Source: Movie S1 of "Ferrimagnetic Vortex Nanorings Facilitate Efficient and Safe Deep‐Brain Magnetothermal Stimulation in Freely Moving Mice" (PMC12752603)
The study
The authors use magnetic nanoparticles as heaters in an alternating magnetic field (AMF), aiming to open the heat-sensitive ion channel TRPV1. They compare ring-shaped iron oxide particles (FVIOs) with conventional superparamagnetic ones in cultured cells and in mouse brain.

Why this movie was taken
It is part of the calcium imaging in culture. The cells are most likely HEK293T cells expressing His-tagged TRPV1, given FVIOs coated with anti-His antibody (324 µg/mL Fe). The file carries no descriptive caption; it could instead be Movie S2, the same test in TRPV1-expressing cortical neurons. Green is Fluo-4, a calcium indicator that is brighter when intracellular calcium rises. The mCherry that marks TRPV1 expression is not shown in the frames seen. Single panel, confocal microscope, 20× magnification. A printed label reads AMF OFF or AMF ON; the field is 20 mT at 290 kHz. No clock or scale bar is visible in the frames seen, and the frame interval is not stated.

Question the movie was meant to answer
Does Fluo-4 fluorescence in the cells differ between field off and field on, and if so, in which cells and when?

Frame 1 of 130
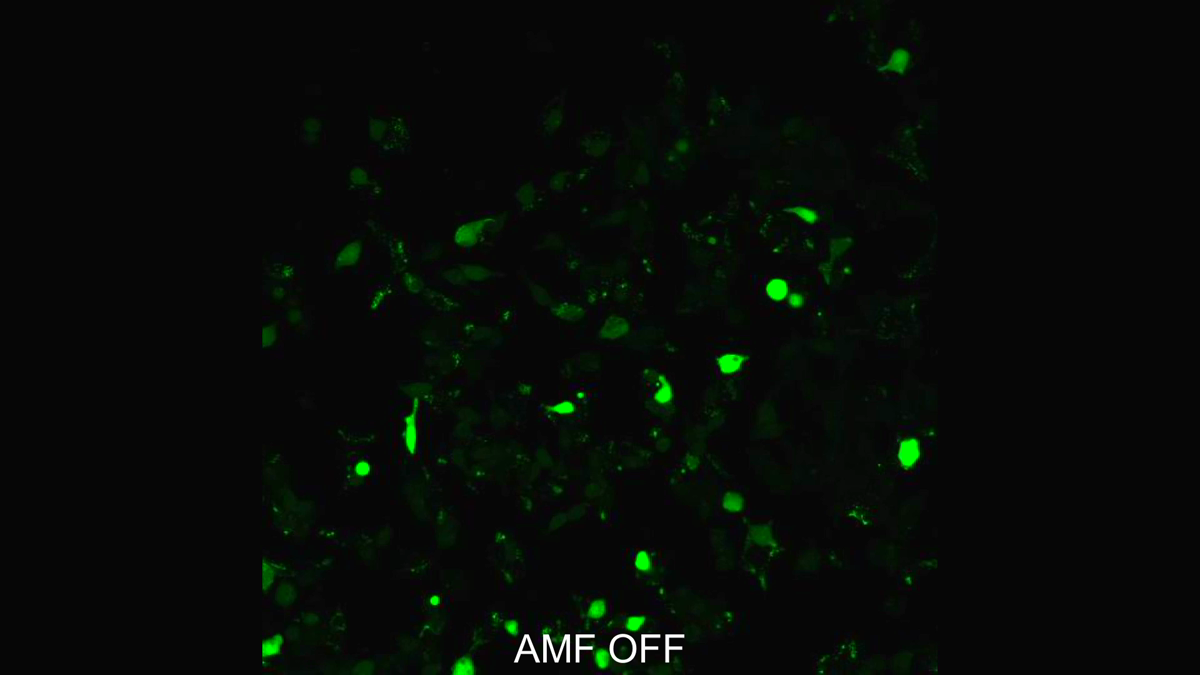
Most of these cultured cells, probably HEK293T, are resting with low cytosolic calcium, held there by pumps that export calcium or store it in the ER against a roughly ten-thousand-fold inward gradient. TRPV1 is a cation channel that in other work opens near 42 °C. Here, antibody-coated nanorings should sit on its His tag, so an alternating field would heat the particles beside the channel; if it opens, calcium should enter down the gradient and Fluo-4 should brighten throughout the cytosol.

With the field off, Fluo-4 is faint in most cell bodies, which leaves them room to report a rise. A scattered minority is already bright, some near saturation. The smooth, round ones are probably injured or dying cells that have lost calcium control; the bright spindle-shaped or angular ones may have leaky TRPV1, spontaneous activity or simply more dye. Saturated cells could hide any further increase. Many dim cells also contain fine puncta, probably dye trapped in organelles such as lysosomes or mitochondria rather than local calcium signals.

One still frame cannot separate steady from fluctuating calcium, and without mCherry we cannot tell which cells carry the channel. The informative responders will be dim cells that brighten after the field comes on.

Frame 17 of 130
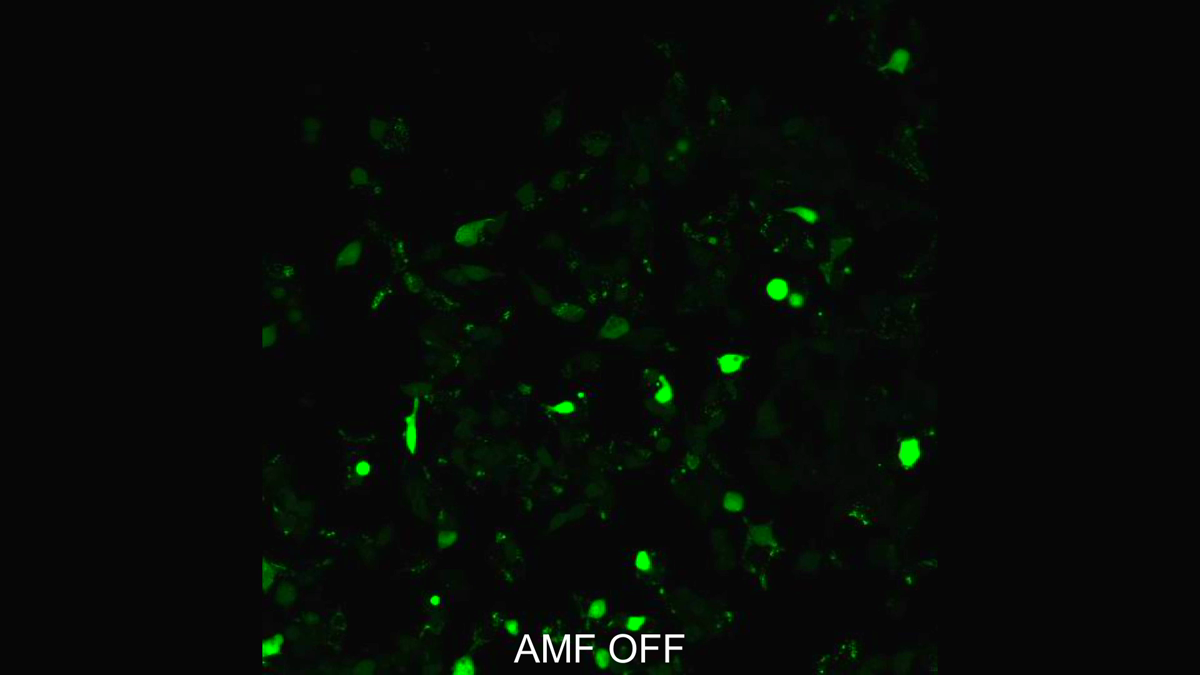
One cell raises its cytosolic calcium with the field still off, so the culture has a spontaneous background against which any field response must be judged. This cell, below the bright spindle-shaped one, is barely visible through frame 6, brightens by frame 9, is brightest around frames 12 to 14 and remains elevated at frame 17. Fluo-4 rises across its body rather than at puncta, as expected when calcium spreads through the cytosol. The source could be ER release through IP3 receptors, perhaps triggered by ATP from damaged neighbours, or entry through a TRPV1 channel that opened without heating; this movie cannot tell which. Its neighbours stay dim, so no calcium wave spreads from it.

Nearly all other cells hold steady, dim and bright alike. The bright cells therefore show no obvious oscillation over this interval, making brief spontaneous spikes a less likely explanation for them than sustained high calcium or heavy dye loading.

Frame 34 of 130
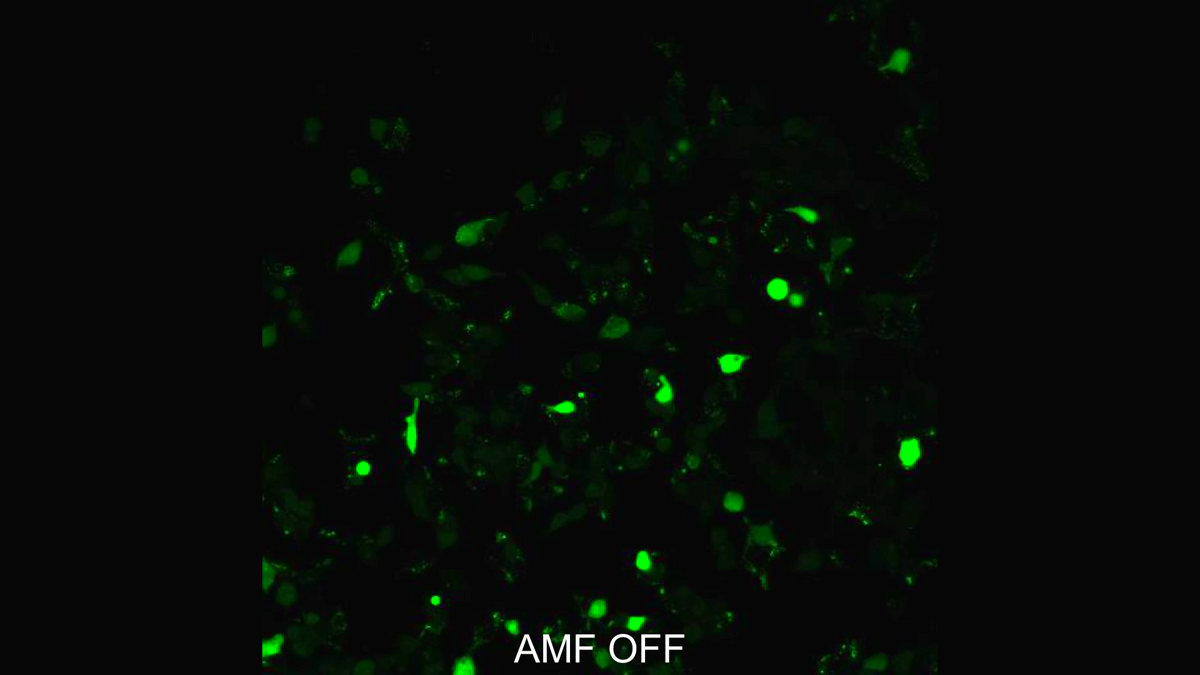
The cell that raised its calcium earlier with the field off now recovers, so its clearance machinery is intact. Its Fluo-4 falls gradually from frame 17 and is close to the level of its dim neighbours by frames 31 to 34, a decline slower than its rise. SERCA pumps refilling the ER and plasma-membrane pumps exporting calcium probably account for this, once release or entry has stopped. Full recovery argues against membrane rupture or a persistently open channel, but still does not identify the source.

As that cell recovers, other cells start their own rises. A dim, angular cell or touching pair near the centre brightens modestly from about frame 28 and is still bright at frame 34, and a cell at the lower edge has become visible by then. These onsets are scattered and staggered, which suggests independent spontaneous activity rather than a shared stimulus. One of the very bright cells at the lower edge meanwhile fades smoothly to less than half its signal, the exception among the bright cells; it may be clearing a calcium load or leaking dye. Most cells remain steady, so a field effect should appear as more cells responding, or responding together.

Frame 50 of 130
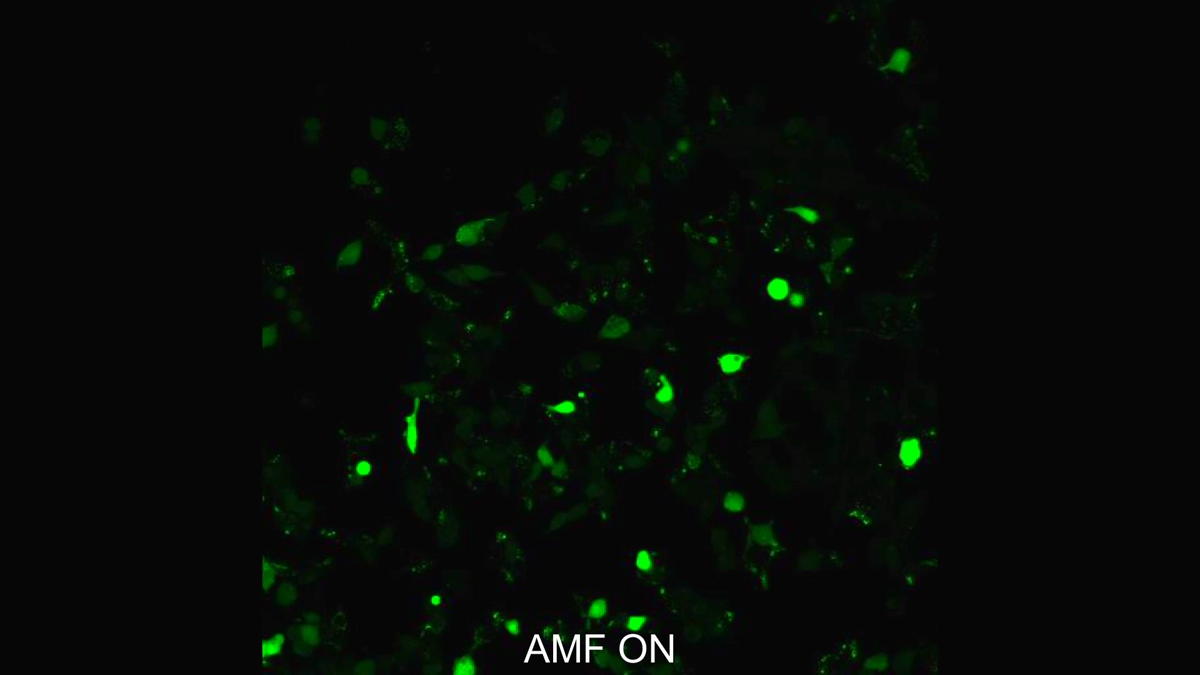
A few more dim cells raise cytosolic calcium after the field comes on at frame 37, but these early rises grow out of activity that began with it off. In the central group, which now resolves into at least three cells, the upper cell brightens strongly by about frames 41 to 45. A neighbour to its side rises by about frame 43, while the lower cell that was raised before the field fades. In the lower-left cluster one cell is already brighter at frame 36, before the field; the cell touching it starts by frame 38 and is strong by frame 45. In both places ATP or gap-junction signalling could have passed the activity between neighbours.

Only a small cell beside the elongated bright cell at upper left stands apart, and it too creeps up slowly from about frame 31 before climbing faster at frame 41. That steepening could mean its TRPV1 began to open as nanorings warmed, but a slow spontaneous rise would look similar. None of these cells is therefore a clean field-only responder, and their onsets are about as frequent as in the last field-off frames. The lower-edge cell peaks around frame 38 and then dims, and most cells stay unchanged.

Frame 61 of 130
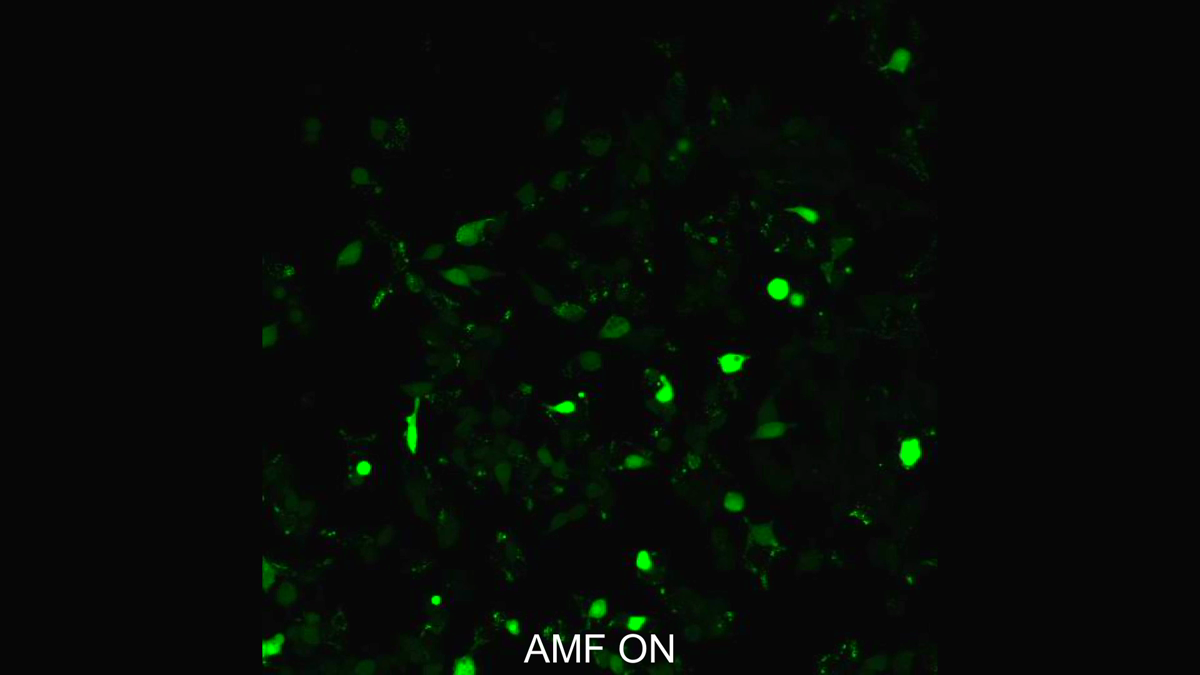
More dim cells now raise cytosolic calcium, and their onsets come more often than in the field-off period, which strengthens the case for a field effect. A cell to one side of the central group rises from about frame 52 and stays high, while a fainter neighbour on the group's other side brightens modestly. By frames 59 to 61 three well-separated cells follow: a spindle-shaped cell toward the right, a rounder cell above the bright central cells, and one of a touching pair at upper left. None of the three was active before the field, so they are cleaner candidates than the first risers. Each brightens through its body, as cytosolic calcium should.

Their separation argues against a single spreading wave. Delayed, staggered onsets would fit particle heat building up until cells with enough TRPV1 and bound nanorings reach threshold, but bulk warming or spontaneous release remains possible.

The central group's upper cell and the later of the two lower-left cells fade with the field still on, so clearance is outpacing entry or release there, perhaps after TRPV1 desensitises. Most cells stay unchanged.

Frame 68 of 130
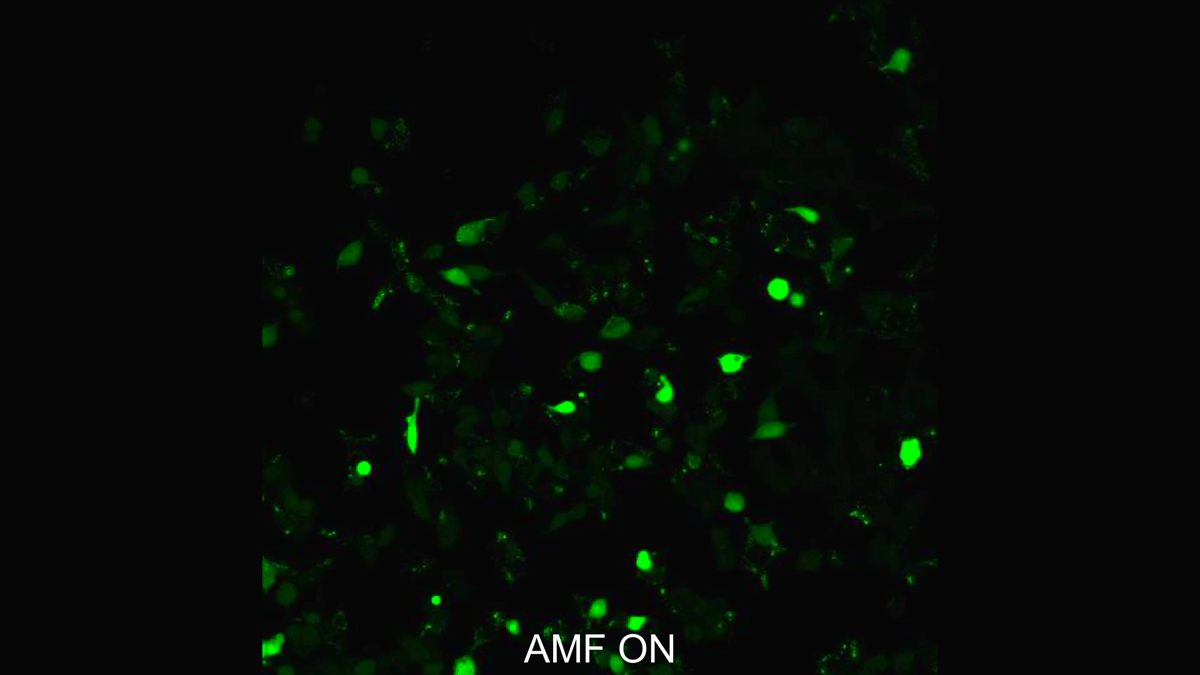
The three cells that had just begun to respond now hold cytosolic calcium high, so influx or release outpaces clearance through the first part of this interval. The rounder cell above the bright central cells climbs most clearly through frames 62 to 66, then levels off. One member of the upper-left touching pair has almost finished its rise by frame 64 and stays bright while its partner barely changes, which argues against easy calcium passage between them and fits cell-to-cell differences in TRPV1 or bound nanorings. The spindle-shaped cell stays high.

Recruitment continues weakly: a central cell and a cell in the upper middle become visible by about frames 64 to 68, and a faint elongated cell near the bright round cell appears at frame 68.

Meanwhile the cell beside the central group that rose around frame 52, and its fainter counterpart opposite, lose calcium signal with the field on. Responses are therefore transient in some cells, perhaps through TRPV1 desensitisation plus pumping, although spontaneous release could look the same. In other work, sustained heat alone also desensitises mouse TRPV1 (PMC6513986). Most cells remain unchanged.

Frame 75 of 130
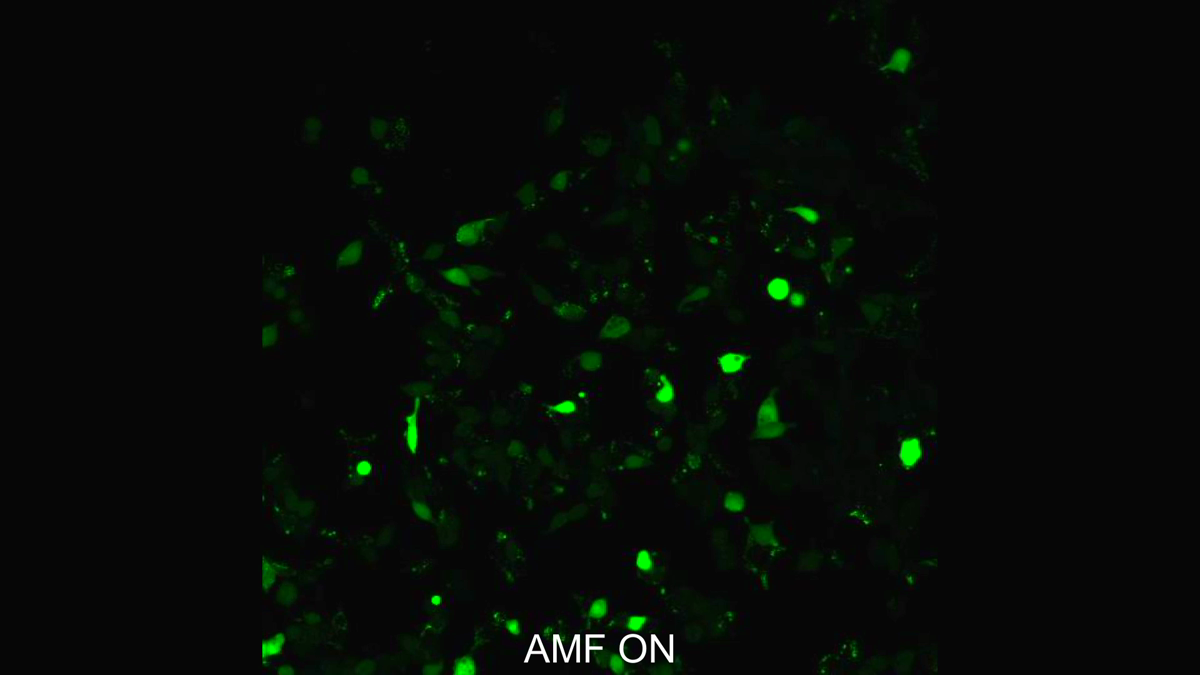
Fresh cells raise cytosolic calcium faster than earlier responders clear theirs, so the number of raised cells is growing, to about a dozen by frame 75, although individual responses remain transient. The clearest new response is in the cell touching the right-hand spindle-shaped responder. It climbs from about frame 71 and is strong through its body by frame 75, as the spindle-shaped cell fades. The order could mean ATP or gap-junction signalling passed between them, but the lag of roughly twelve frames also fits two cells reaching TRPV1 threshold separately.

Elsewhere, an elongated cell left of the bright round cell rises by frame 71, a cell just below the bright spindle-shaped cell by frame 73, and an upper-middle cell by frame 75. The cell below the bright spindle-shaped one is not the cell that fired with the field off, which lies beyond it and stays dim; its response is therefore a new one.

The rounder responder above the bright central cells declines steadily, probably as pumps outpace entry or release. Most cells remain unchanged, which argues against a uniform thermal response.

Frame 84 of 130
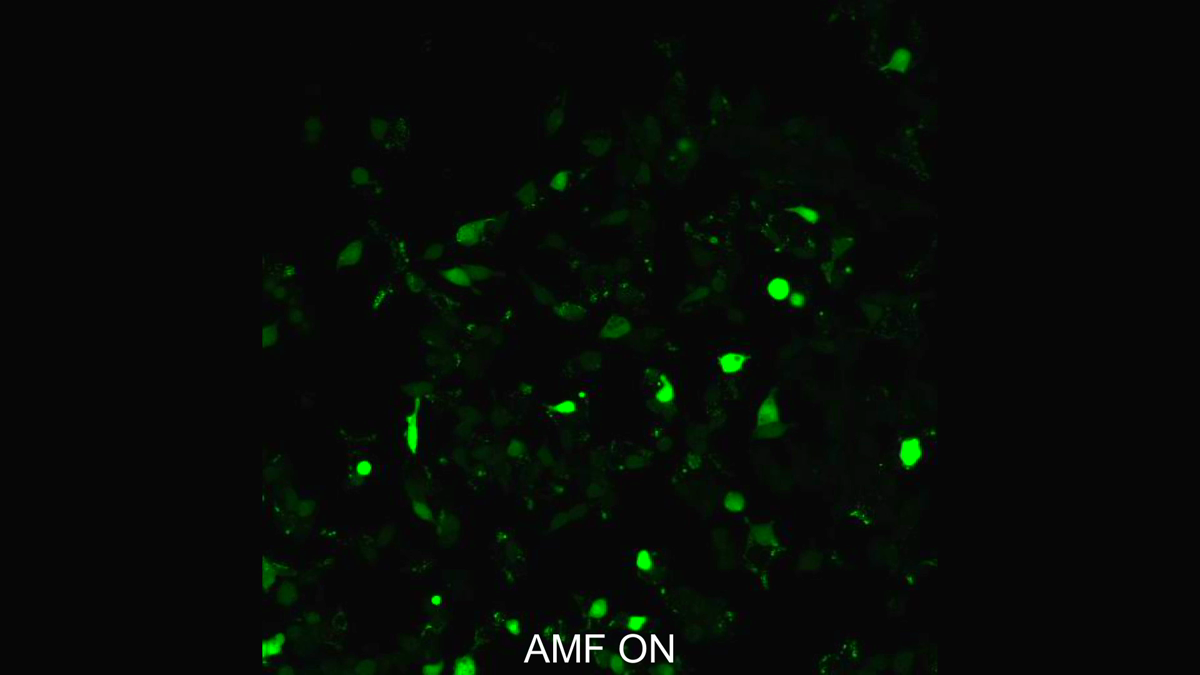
The turnover of calcium transients continues under the field, with recoveries about balancing new rises, so the number of raised cells hardly changes over this interval. The rounder responder above the bright central cells falls back almost to its dim neighbours. The elongated cell left of the bright round cell also dims, as does an upper-middle cell. Steady neighbours rule out general bleaching, so pumps are probably restoring low calcium after entry or release slows.

In the right-hand touching pair, the spindle-shaped cell that fired first keeps declining through frame 84, while its later partner reaches its peak around frames 78 to 80 and stays high. A sharp border separates the two. Their calcium is therefore not tightly shared, which favours separate control in each cell, though a delayed ATP signal could still have linked their onsets.

The upper-middle cell that began at frame 75 becomes strong by about frame 80. Newer rises are scattered: a fainter cell below it becomes visible, and another appears beside the elongated cell by frames 83 to 84. Repeated TRPV1 opening and desensitisation could explain this, but so could spontaneous ER release, since brief recovery also occurred with the field off.

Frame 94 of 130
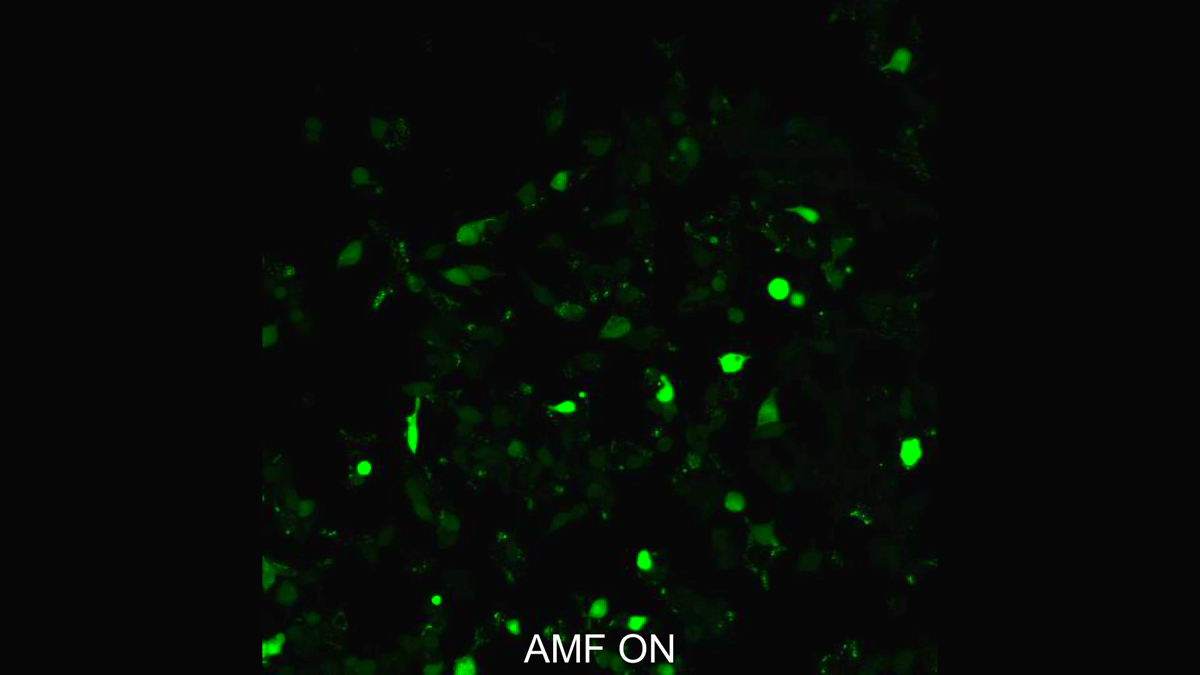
The culture keeps turning over calcium transients under the field, with recruitment now somewhat ahead of recovery. In the right-hand touching pair, the spindle-shaped cell that fired first is close to baseline by frame 94, while its later partner stays elevated and declines only slowly. The cell just below the bright spindle-shaped one also dims, so pumps still restore low calcium during field exposure, as they did with it off.

New rises are modest. An upper-middle cell brightens through its body by frame 89, and another becomes distinct left of the teardrop-shaped cell by frame 94. As the elongated cell left of the bright round cell fades further, its small neighbour and a cell below become clearer by about frames 89 to 94. This local sequence could reflect ATP released between neighbours, or separate TRPV1 thresholds; no continuous wave links them. At lower left, the cell abutting the one that fired before the field brightens slowly by frames 88 to 94, while that earlier responder stays dim.

Weak, asynchronous recruitment still fits uneven channel expression or nanoring binding, but spontaneous release remains possible. The persistently bright cells barely change, so they add little evidence about heating.

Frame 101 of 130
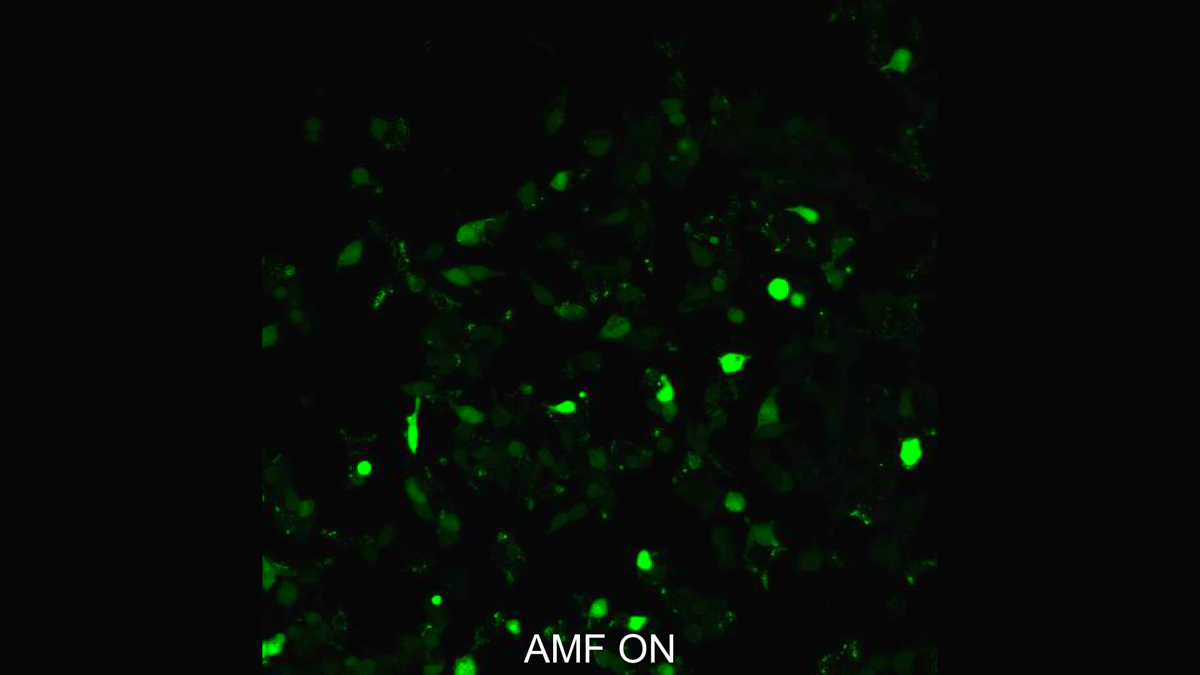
The field-on culture is still producing scattered calcium transients, and the clearest new one is in the cell between the bright spindle-shaped and teardrop-shaped cells. Its cytosolic calcium, only slightly raised at frame 94, climbs mainly around frames 96 to 98 and then holds, so entry or release is roughly matched by clearance.

Just below the bright spindle-shaped cell, calcium rises by frame 101 in the upper part of an elongated body whose lower part was the region that had brightened at frame 73. The lower part goes on dimming, and a sharp border separates the two. Free calcium would even out within one cytosol, so these are probably two touching cells firing in turn rather than one cell firing twice. The lag, a little over twenty frames, allows either a slow signal between them or separate thresholds.

Weaker rises appear in an upper-middle cell, in one tucked under the curved bright cell, and in one above the bright angular cell at far right. Meanwhile, an upper-middle responder fades. Such distance between responders argues against a single travelling wave, but not against independent spontaneous activity. Most cells stay unchanged, so prolonged field exposure has still not recruited the culture as a whole.

